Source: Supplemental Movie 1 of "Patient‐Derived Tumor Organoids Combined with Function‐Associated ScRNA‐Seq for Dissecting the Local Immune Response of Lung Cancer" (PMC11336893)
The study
The authors grow organoids from lung cancer patients' tumours, treat them individually with an immune checkpoint antibody or control IgG, and sequence RNA from the single cells of each organoid. Cells and organoids are placed in chip microwells by an automated instrument (SCDI).

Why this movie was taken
It demonstrates the instrument on single cells. The view is from its own microscope camera, apparently transmitted light without fluorescent markers; the green tint is not a reporter. A motor-driven, hydraulically controlled glass capillary (microneedle) takes up and releases cells from suspension. A YOLO neural network, trained on about 600 images, recognises cells and the capillary tip in real time. Coloured boxes labelled "sample" or "Single-Cell" are software overlays; their percentage is probably detection confidence. Microwells are in a 12 × 8 array on each reaction chip. The cell type, treatment, playback speed, frame interval and scale are not stated for this movie.

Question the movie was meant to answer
Can the instrument recognise individual cells, pick them up and deliver them singly to microwells, and how does each step proceed?

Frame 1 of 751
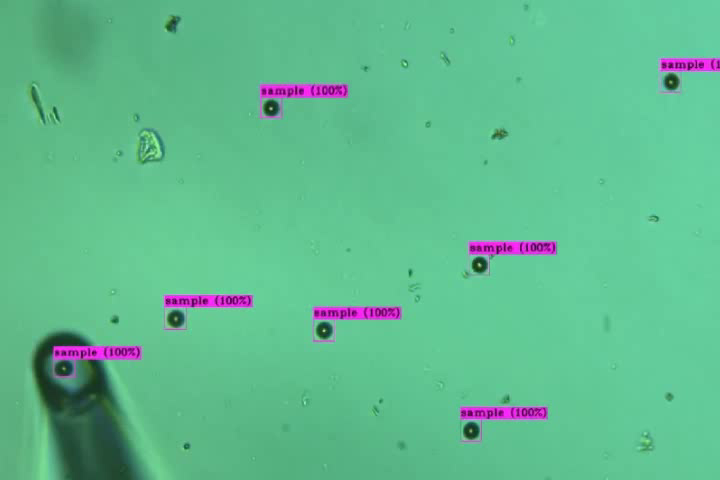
Dissociated single cells lie sparsely in suspension medium, probably settled on the dish floor since they share one focal plane, and the capillary is already in position to take one. Seven are recognised as "sample". Each is a compact sphere, seen as a dark rim around a bright centre because the rounded cell refracts transmitted light like a small lens. Animal cells detached from neighbours and matrix typically round up as cortical tension goes unopposed by adhesion. The outline alone cannot reveal cell type or viability.

The irregular fragments and smaller specks, possibly debris from sample preparation, carry no boxes, so the network is separating round cells from other material here. That matters because a fragment or doublet in a microwell would contaminate what should be one cell's RNA.

To collect a cell, hydraulic suction should draw fluid into the glass bore and carry the cell with it; reversed flow would then release it into a microwell. One cell now appears within the outline of the opening, which is a few cell diameters wide, while its nearest recognised neighbour lies well outside. This spacing favours taking a single cell, but a view along the bore cannot show whether the cell is inside the capillary or still beneath it. The movie will test whether uptake and release stay one cell at a time.

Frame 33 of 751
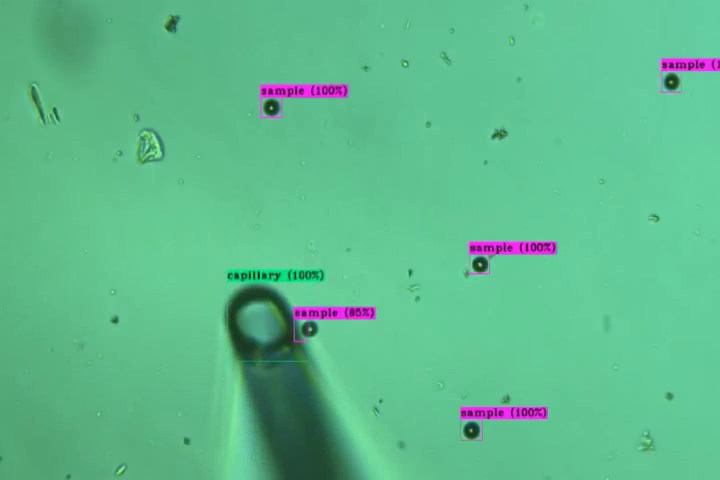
The capillary has taken up two cells in succession and is now drawing on a third, so five recognised cells remain. The first vanished from the opening within about six frames. The second stayed in view beneath or inside the opening, then was gone about six frames later. Both places are empty once the tip has moved on, so the cells were carried away rather than hidden, probably up the bore by hydraulic inflow.

The third cell has shifted by nearly its own diameter toward the arriving tip. An advancing tip alone should push fluid, and the cell, ahead of it, so this fits suction. It also suggests weak adhesion to the dish. The more distant cells and a small unboxed particle near the second pickup site stay put, so the strong pull is confined to the mouth.

No release is visible between uptakes, so the capillary probably holds its cells in series, and delivering one per microwell will depend on controlled release.

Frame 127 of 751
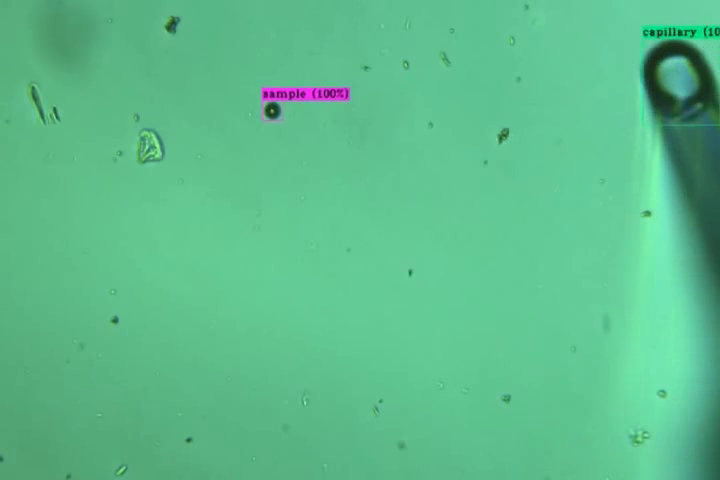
The capillary has cleared three more cells and then lost sight of a fourth, but this last pickup is not clearly one cell at a time. The third target is gone by frame 49, the next by 71 and the following one, last seen at the inner rim, by 99. Their vacated sites stay empty, so these cells were probably carried up the bore.

While the tip settles over its sixth target, another round cell that was not in view at the start appears at the field edge and is boxed at frames 119–123, several cell diameters from the mouth. By 125 the target has gone from the mouth and this newcomer lies against the outside of the rim. By 127 it has vanished too. It may have been drawn under the rim by continuing inflow, which would make a double pickup, but glass could be hiding it or it could have been swept out of view.

The neighbour that drifted about two-thirds of a diameter earlier moved mainly at 53–63, while the tip travelled, and hardly at all when its neighbour disappeared at 69–71. Wake from the moving glass therefore explains that drift better than suction. No cell is seen leaving the tip, so serial loading remains likely and delivery untested.

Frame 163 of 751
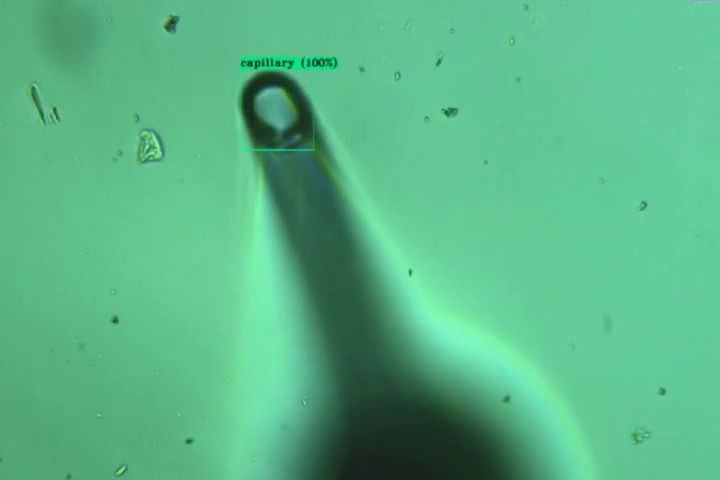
The capillary has very probably taken the last of the seven cells first recognised. The cell kept its place as the tip arrived, still resting on the dish. By frame 157 it had shifted about half a diameter toward the middle of the mouth, and by 159 it was gone. Its original site now lies within the clear opening, so it was probably drawn up the bore, though the rim could still hide a displaced cell.

The previous pickup site is now uncovered and holds neither the sixth target nor the extra cell that had come to the rim. That supports uptake of the sixth target. The extra cell's fate stays open: it may have entered with it, or it may have been washed aside, because from frame 137 a detection box just overlaps the field margin near that site, as if a cell lay barely out of view.

Loose debris beside the tip's path moved several particle widths in the direction of travel, starting before this cell was taken, while fragments just ahead of the mouth stayed still. Moving glass therefore drags fluid along its flank.

No cell has visibly left the tip, so seven cells, possibly eight, may now be stored in series. Single-cell release is still untested.

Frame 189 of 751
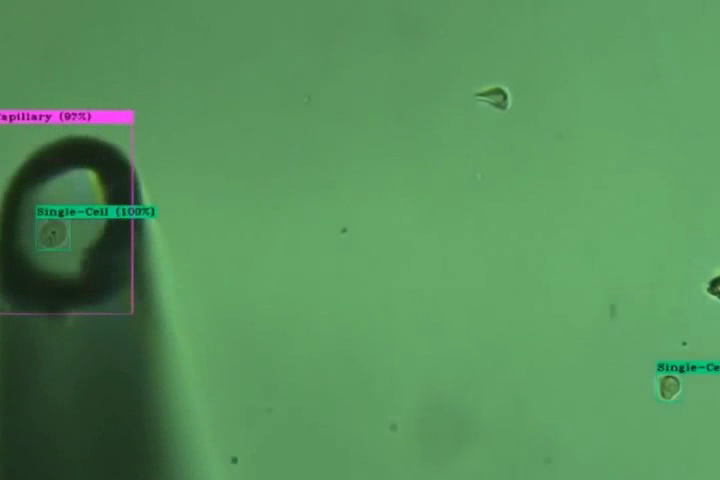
The movie has cut to a new field with different labels and an apparently larger view, so the fate of the seven collected cells is not shown. Two cells are recognised as "Single-Cell" here, and the capillary is closing on one of them. Its tip sharpens as it crosses toward the target, probably descending toward the plane where the cells rest. The target now lies within the mouth, which is about three cell diameters wide.

This cell keeps its position throughout, so uptake has not begun. The approaching glass alone does not dislodge it, which suggests gentle flow, some attachment to the dish, or both. Fine dark granules are visible inside it, probably vesicles or other organelles, but they do not establish cell type or viability.

The second cell, slightly less round, stays put well outside the mouth. A teardrop-shaped object remains unboxed; it could be debris or a deformed cell, so its rejection does not by itself prove correct recognition.

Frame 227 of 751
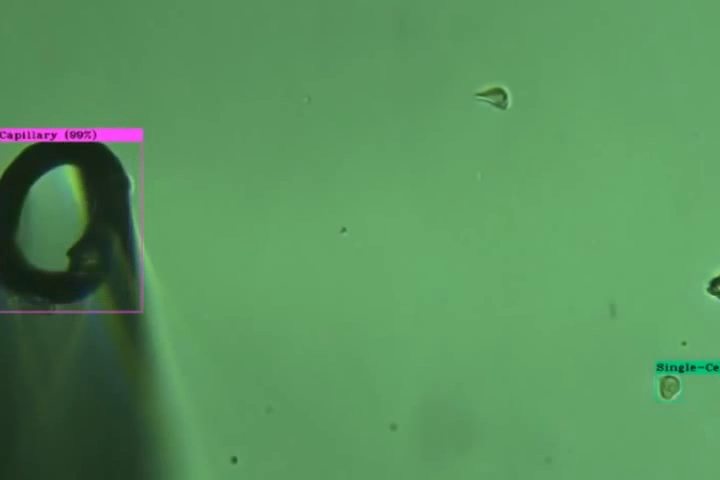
The capillary has almost certainly drawn its target up the bore, and this time the cell is caught in transit. It rests in place while the tip sharpens toward its plane, and through frame 208 it shifts only slightly. By 214 it has crossed about a diameter toward the inner wall of the mouth and become faint and blurred, and by 221 it is gone. Loss of focus together with displacement is what a cell lifted off the dish into the glass should show, although fast motion would also blur it, and the rim could still hide a cell that slid under it.

The abrupt start suggests that hydraulic inflow began only once the tip was seated. The cell's earlier stillness therefore says little about adhesion, and any attachment was weak enough for the flow to overcome.

The second recognised cell and the teardrop-shaped object do not move, so the pull did not reach them, and only one cell was taken. Its release remains to be seen.

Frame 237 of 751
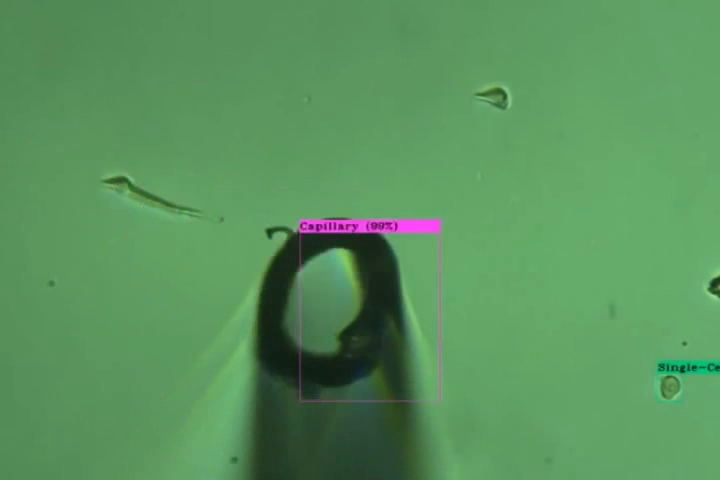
The travelling capillary has left a tapered track fixed to the dish, and this is probably not the cell it just collected. The dish there was clear before the tip arrived. A small bulge appeared at the outer rim by frame 209, as the tip settled, while the target still sat intact inside the mouth, so the two are different things. As the tip then slides away, still in focus and so probably close to the dish, a strand with two roughly parallel edges is uncovered along its path, and by 237 a dark hooked fragment trails at the rim.

Two explanations fit. The glass may have pressed into and scored the dish surface, leaving a groove and a curled shaving; the sharp parallel edges, complete lack of movement and hooked fragment favour this. Alternatively the tip may have smeared sticky material along the dish, such as debris or the cytoplasm or DNA of a damaged cell. The image cannot separate them.

The remaining recognised cell has not moved as the tip travels toward it. Contact between glass and dish would matter for the cells, because it can crush a target under the rim or carry loose material into its sample.

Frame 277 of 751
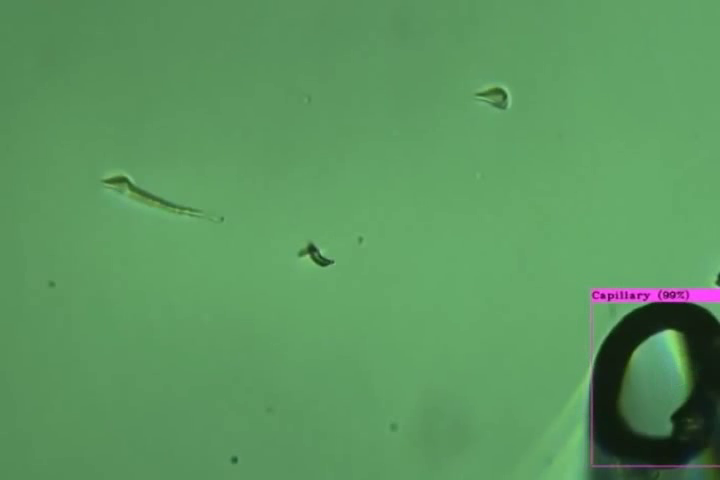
The capillary has probably drawn up the second recognised cell, leaving none boxed. The rim passed over this cell at frame 250, yet by 257 the cell sat unmoved in the mouth. The tip therefore cleared it from above, then sharpened as it came down. The cell stayed put through 264, shifted only slightly by 270, and was gone by 277. Its original site now lies empty within the clear opening, so inflow probably lifted it quickly once the tip was seated. As with the earlier pickup, the rim could still hide it until the tip moves away.

The hooked fragment has come off the glass. It was dragged a short way further, left on the dish by 244, then opened or turned to show a second arm by 250 and settled. Carry-over by that piece, which I raised earlier, is therefore less of a concern, though smaller residue cannot be excluded. The tapered track neither shifts nor changes shape after the tip has gone, as expected of a groove in the dish, although firmly stuck material would look the same. Release into a microwell has not yet been shown.

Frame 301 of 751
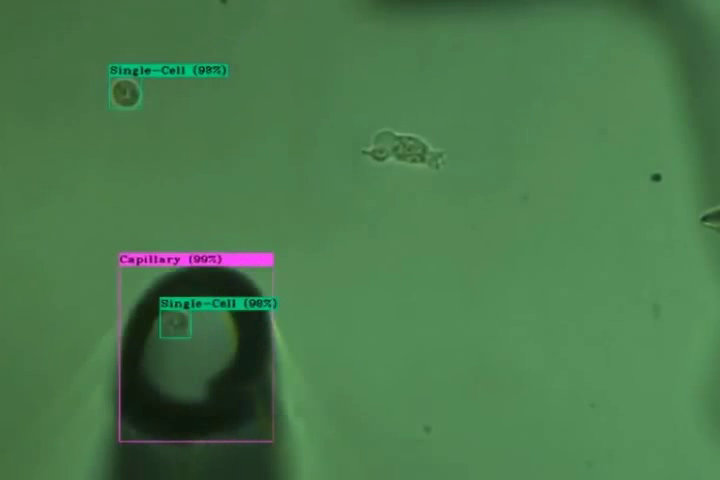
The movie has cut to another field, so the last pickup was never confirmed by the tip moving away. The capillary is now closing on one of two newly recognised cells. As the tip approaches, the target slips about a third of its diameter ahead of it, so advancing glass or background flow is already moving a cell that is only loosely held. It then lies within the outline of the blurred rim, which sharpens as the tip probably descends from above. The target looks fainter through the mouth, probably because it is being viewed through the bore and the glass around it.

A dark, curved border now encloses part of the field. It could be the wall of a microwell or of a loading chamber. If it is a microwell, the two cells could have been released here earlier, but no frame shows that, and the approach resembles another pickup.

An unboxed granular body with rounded bulges lies nearby, perhaps a small clump or a blebbing, damaged cell. Leaving it out would help keep each sample to one intact cell. The granular body and the second cell move much less, by about a fifth of a cell diameter or under, so the disturbance is strongest close to the tip.

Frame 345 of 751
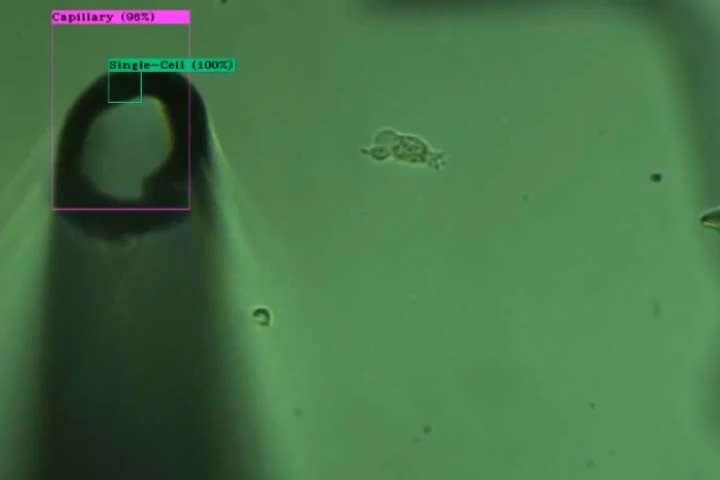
The capillary has probably taken the first target into its bore, but this pickup is less certain than earlier ones. The tip sharpens as it settles toward the cell's plane. By frame 308 the cell lies against the inner wall of the mouth, partly cut off by glass. At 316 only a pale edge, possibly the cell's margin, remains there, and by 330 the opening is clear. Inflow would explain this, yet the descending rim could also have covered the cell, and the shaft now hides its original site.

A small crescent-edged body is uncovered beside the shaft once the tip moves on. It is clearly smaller than the recognised cells and lies where the outer rim had pressed. The dish there was clear before the tip arrived, so the body was produced or deposited during this pickup. It could be material pushed out, a damaged remnant of the target, or a mark or shaving made by the glass, as in the previous field.

The second cell stayed still until the tip crossed it and is now hidden under the rim; its box marks its last position, not uptake. The granular body has not moved, so any flow remained local.

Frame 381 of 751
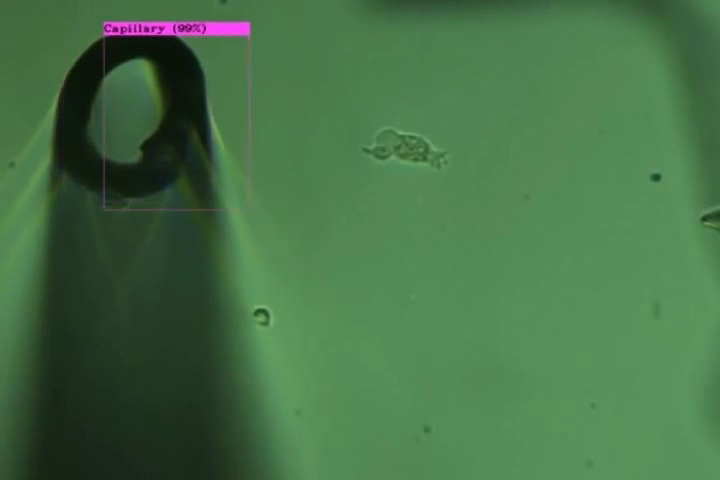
The capillary has probably drawn up the second recognised cell, leaving none boxed. Its reappearance intact in the mouth at frame 351 shows that the rim had only been hiding it and had passed above it. As the tip sharpened toward the dish, the cell drifted sideways about half a diameter by 363, then was gone by 369. A slow shift followed by abrupt loss suggests that weak flow loosened or rolled the cell before stronger inflow lifted it. Its original site is empty within the clear opening, although it was moving toward the inner wall, so the rim could still cover it.

A small particle outside the rim then drifts toward the tip by 381. Continuing inflow could do this, but the glass also starts moving that way, so wake is equally plausible. The granular body and the crescent-edged body stay put.

A pale, curved outline behind the rim travels with the tip, so it is probably a glass irregularity or adherent material rather than a cell on the dish. No release has been seen.

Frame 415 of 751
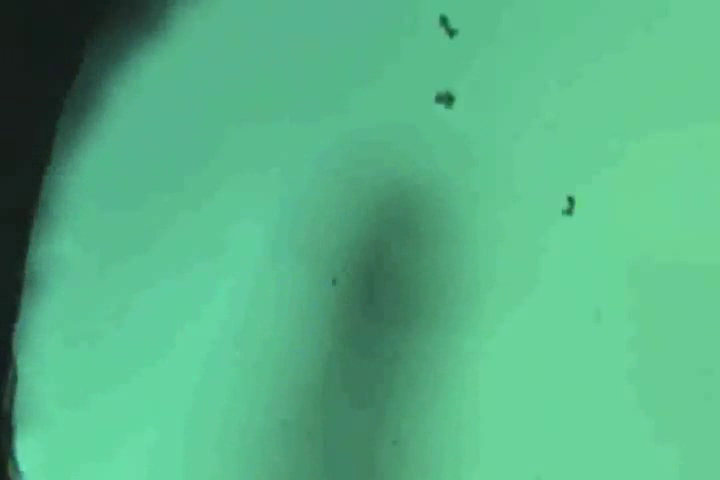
The instrument has very probably delivered one cell into a microwell, the first evidence of release, though a cut hides the cell leaving the glass. In the new field, with its curved wall, the cell lies just outside a sharp, stationary tip and is still coasting outward, about one diameter farther from the mouth by frame 389. That is what lingering outflow after an ejection should do. From 391, as the tip blurs and lifts, the cell reverses and drifts about three diameters back toward the tip and shaft, more slowly with time, while specks near the wall stay put. Fluid drawn in behind the rising glass best explains the reversal, and the cell stays sharp, so it probably rests on or near the floor.

As the stage starts to move, a second, darker object slides into view in the same well at 399 and is also boxed "Single-Cell". It moves with the well, so it lies in it. It lacks the bright centre of the delivered cell and may be misread debris, but single occupancy of this well is not secure. The dark, round body at the wall is probably an air bubble.

The stage then crosses an opaque partition into another well, with the capillary only a shadow high above. Three irregular dark particles lie there, unboxed, and no cell is recognised, so single occupancy remains possible there.

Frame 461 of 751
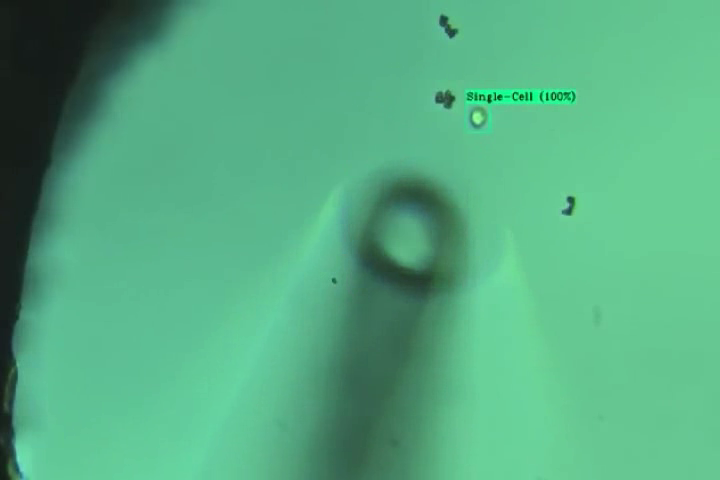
The instrument has now delivered a single cell into a microwell that held no recognised cell, with the cell seen leaving the glass. The capillary descends and its mouth is empty at frame 438. A cell appears at the inner wall on the shaft side by 446, and by 453 it sits about ten cell diameters away, beyond the far side of the tip. Outward hydraulic flow best explains this fast, directed travel. Only one cell emerges, so ejection was metered finely enough here.

The three dark particles do not move, even the one beside the cell's landing place, so they are probably stuck to the floor. As the tip blurs and lifts, the cell drifts back toward it by one to two diameters. This repeats the first well's drift and favours fluid drawn in behind rising glass, though slight suction is possible. The cell stays round and sharply outlined, without obvious rupture, but viability is untested.

Small material remains on the mouth's inner wall throughout release, so residue could still be carried between wells.

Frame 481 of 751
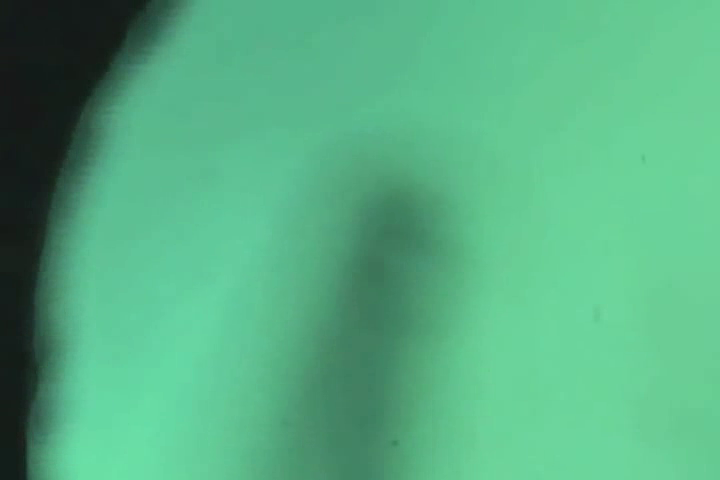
The instrument has left the delivered cell in its microwell and moved to the next, which shows no recognised cell before release begins. As the stage starts moving, the cell's detection box and the dark particles shift together relative to the capillary. The cell is therefore probably staying in its well, although motion makes it too faint to confirm. An opaque partition then crosses the view before the next curved wall appears, so the two wells look physically separate, which should keep the first cell from being carried over.

The capillary is now only a broad shadow, raised far above the floor, and this clearance should avoid striking the walls or stirring settled cells. No pickup comes between the wells. If a cell emerges here, the bore must already have held it, supporting serial loading.

Two faint specks hold their place in view while the wells change, so they probably lie in the optics and are not debris beside the cells. Part of the well remains out of view, so its emptiness is likely but not proven.

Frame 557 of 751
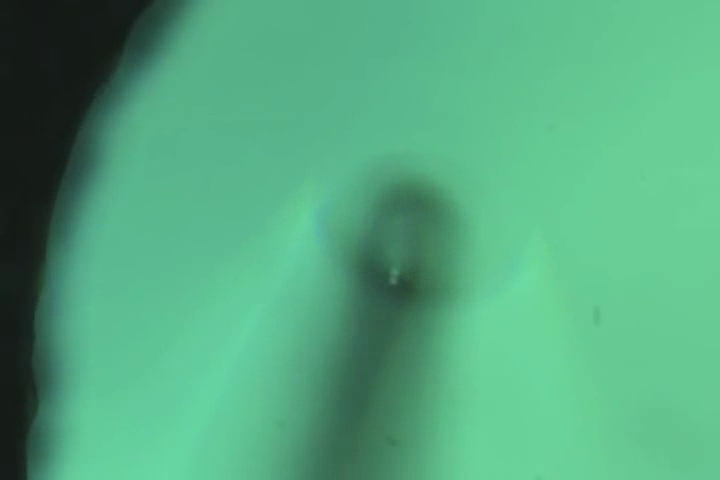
The capillary has brought another stored cell down its bore and out, and this time the cell is seen inside the glass. The tip descends and its mouth is empty at frames 506 and 519. At 529 a blurred bright body lies within the shaft, about three diameters short of the mouth. It is nearer and sharper at 531 and at the shaft-side inner wall by 533. With no pickup between wells, this directly shows that the bore holds cells in series and that outflow brings one to the mouth.

Earlier outflow threw a cell about ten diameters, but this one crosses the mouth slowly, slips under the glass and only just shows outside the rim at 539–543, so hydraulic flow was probably weaker. As the tip begins to lift, the cell is drawn back. It reappears in the mouth at 545–547, then shows as a compact bright body at the shaft-side wall from 549, still weakly recognised there as a cell.

By 557 the tip is blurred and rising. The bright body is shifted and doubled, much as a floor speck is displaced by the starting stage, while the tip keeps its place. The cell therefore probably stayed in the well, but a cell partly drawn back into the glass cannot be excluded. No second cell appears.

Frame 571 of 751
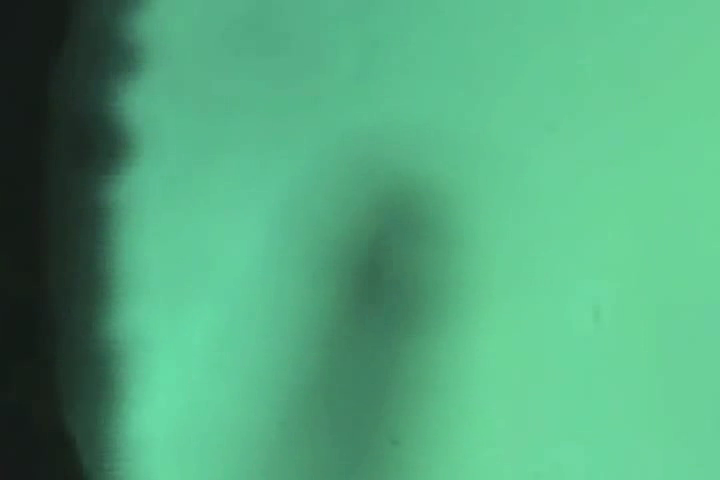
The instrument has left this microwell and entered the next, where no recognised cell is present before release. The previous delivery now looks more likely. The bright body at the rim is absent by frame 559, when the well has begun to slide away but the tip is still in the same place and only slightly more blurred. A cell clinging to the glass should have stayed with the tip, so this one was probably left on the well floor and carried out of view with it. The evidence is indirect, because defocus from the rising tip could also hide a small cell and no boxed cell confirms its landing.

An opaque partition crosses the view before the next wall appears, and the capillary fades to a broad shadow, lifted clear for the transfer. No pickup intervenes, so any cell released here must already be in the bore. Part of this well is out of view, so its emptiness is still provisional.

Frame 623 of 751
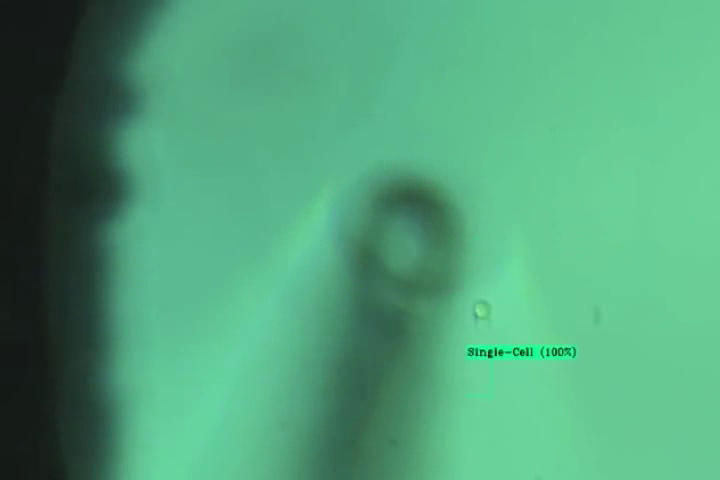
The instrument has delivered another stored cell into this microwell, and this time it is clearly free of the glass. The tip descends with its mouth still empty at frames 588 and 597. At 603 a blurred bright body is inside the shaft just behind the mouth, by 606 one cell is at the shaft-side inner wall, and by 614 it lies some five to six diameters away, beside the tip. Outflow was therefore probably stronger than in the preceding well and weaker than in the one before. Seen in the bore without any pickup between wells, this cell confirms that the glass holds cells in series and yields them singly.

By 623 the tip is blurred and rising while the cell stays sharp, so it is probably on or near the floor. The well wall has begun to shift, so the stage is already moving. That accounts for most of the cell's latest shift along the shaft, but roughly two diameters of drift toward the tip came before it, again fitting fluid drawn in behind rising glass. Residue still clings inside the mouth, and no second cell emerges.

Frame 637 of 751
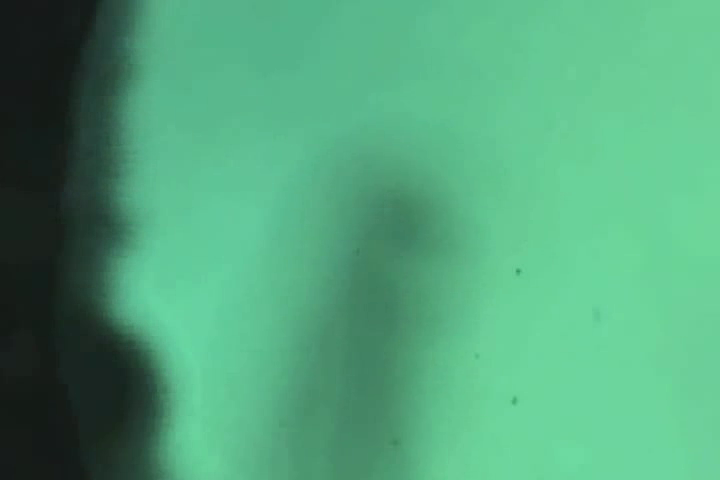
The instrument has moved on to another microwell that shows no recognised cell before release, leaving its last delivery behind. That cell was already clear of the glass when the well slid away, so it probably travelled with the floor and medium of its own well, though it is not seen at frame 625 and its final resting place is unconfirmed. The opaque partition fills the view at 628, and the new well slides in by 632 with the capillary reduced to a raised shadow. No pickup intervenes, so a cell released here must again come from the bore.

This well is not free of material. Several dark specks, about a third of a cell diameter across, shift together with its wall between 635 and 637, so they lie in the well. They are probably debris and remain unboxed. The dark bulge on the wall could be a trapped bubble or a wall defect. Part of the well is still hidden.

